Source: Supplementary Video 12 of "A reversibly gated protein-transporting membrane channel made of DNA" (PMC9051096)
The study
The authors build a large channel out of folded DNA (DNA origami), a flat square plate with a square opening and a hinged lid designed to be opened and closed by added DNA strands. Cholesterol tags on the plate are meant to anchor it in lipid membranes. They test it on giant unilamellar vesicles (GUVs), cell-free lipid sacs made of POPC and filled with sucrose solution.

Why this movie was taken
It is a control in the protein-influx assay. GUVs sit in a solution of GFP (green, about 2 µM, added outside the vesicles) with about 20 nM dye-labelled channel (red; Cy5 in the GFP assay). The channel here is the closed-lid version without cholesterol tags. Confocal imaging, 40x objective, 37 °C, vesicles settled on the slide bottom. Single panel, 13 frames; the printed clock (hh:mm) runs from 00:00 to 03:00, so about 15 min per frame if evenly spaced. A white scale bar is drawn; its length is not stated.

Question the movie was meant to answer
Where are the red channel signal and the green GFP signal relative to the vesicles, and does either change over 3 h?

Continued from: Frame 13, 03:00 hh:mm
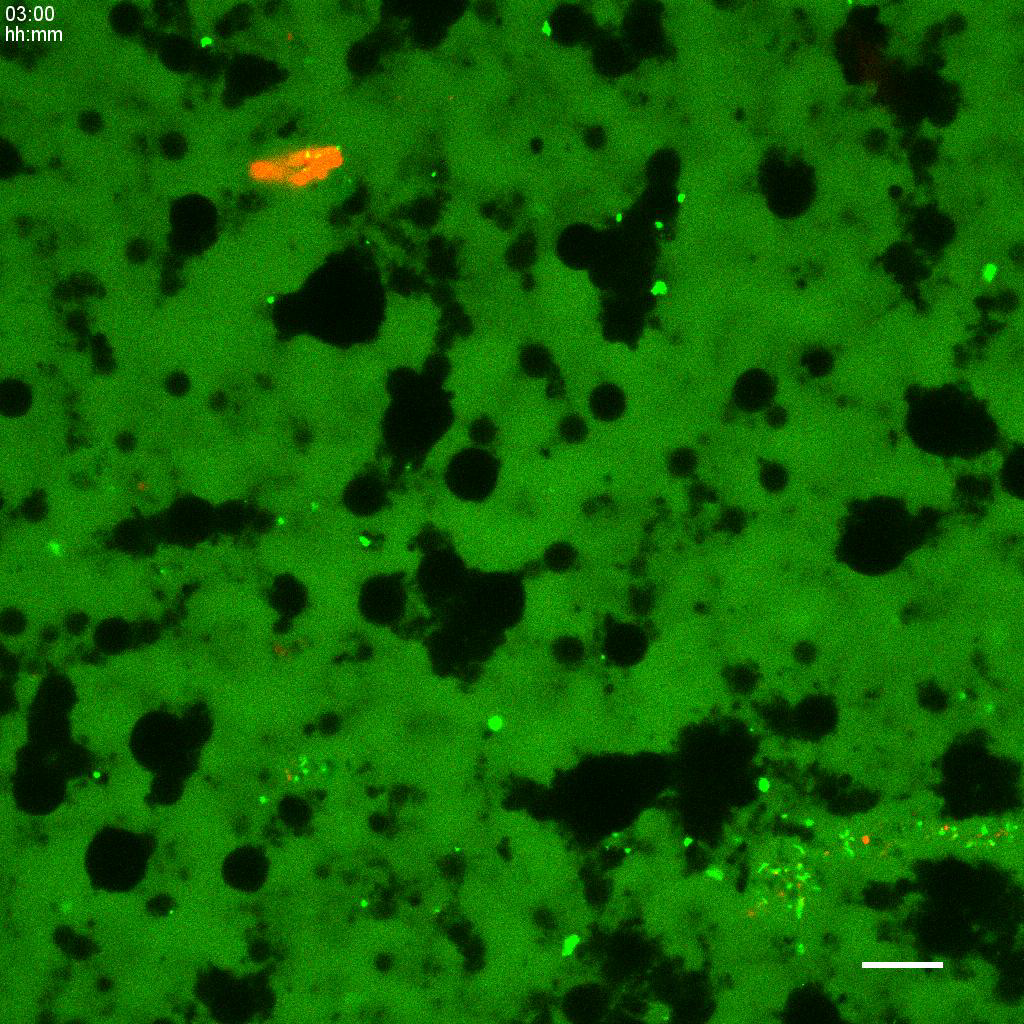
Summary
The POPC bilayers stay GFP-tight almost everywhere for the whole 3 h. GFP fills the solution and lumens are dark at 00:00; in 75 lumens followed from 00:15, the median stays at 21% of the outside level to 03:00, and all but one rise by no more than about 8 percentage points. The exception is a small vesicle beside the large Cy5 body: between 01:30 and 01:45 part of it is replaced by outside-level GFP and a dark wedge remains, through bursting, filling or displacement. A lipid core blocks a folded protein such as GFP, and diffusion would fill a freely open vesicle within seconds, so the membrane must be limiting entry elsewhere. DNA is highly charged, and without cholesterol this channel has little reason to bind: no Cy5 rim forms. Resolvable Cy5 stays in one large body, a fixed patch of specks, a few small deposits and, from 00:15, a faint haze over an edge cluster. Loose specks come and go, including one in a cleft between clusters at 00:30 and 00:45, and become rare. The field shifts between 00:00 and 00:15, and one cluster rearranges by 01:45, but its lumens stay dark.

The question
The GFP stays outside the vesicles, and the resolvable channel signal lies mainly in aggregates between or beside them, not along their membranes. Neither distribution changes in a way that suggests general influx or membrane binding: rims never form, and a faint even Cy5-channel signal in the solution, either dispersed channel or GFP bleed-through, stays constant. The 00:00, 01:45 and 03:00 frames show this best. The study's companion movies show what a positive looks like: with cholesterol, the open-lid channel gives Cy5 rims and many lumens fill (66 of 149 followed), while the closed-lid channel gives strengthening rims but only 3 of 122 lumens brighten. So the missing rim, rather than the dark lumens, separates this control from its cholesterol-tagged closed-lid partner. Sparse bound channel could still be too dim to see, and a very slow leak is not excluded.

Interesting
1. The one vesicle profile lost lies next to the large Cy5 body, with no gain of Cy5 at the site. Sure of the loss, unsure whether it burst, filled or slid away; a single case gives no link to the channel. Test with a membrane dye, a lumen dye and faster imaging.

2. Clustered vesicles appear to press together: notches smooth out beside one large vesicle and along a chain. Beside the large vesicle the neck widens by about 20%, mostly within the first 30 min, while isolated vesicles stay round and equally sharp. This could be adhesion, fusion or a changed slice. Moderately sure of the shape change, unsure of the cause. Test with z-stacks plus lipid-mixing and content-mixing dyes.

3. Loose Cy5 specks become scarcer, from about 15 at 00:00 to 8 at 00:15, 2 at 00:45 and none or one from 01:30, although the large body stays bright. Moderately sure of the decline in this plane. Aggregates may settle or stick; two fixed deposits brighten over the same time, but a slight focus drift is an alternative. Test by counting specks through z-stacks, with and without vesicles.

4. The large Cy5 body shows GFP signal at or slightly above that of the solution, whereas the Cy5 haze over a dark cluster does not. It may be a porous DNA aggregate that GFP permeates or binds. Low confidence, because bleed-through or out-of-focus GFP could contribute. Test with separate channels, GFP bleaching and recovery, and DNase.

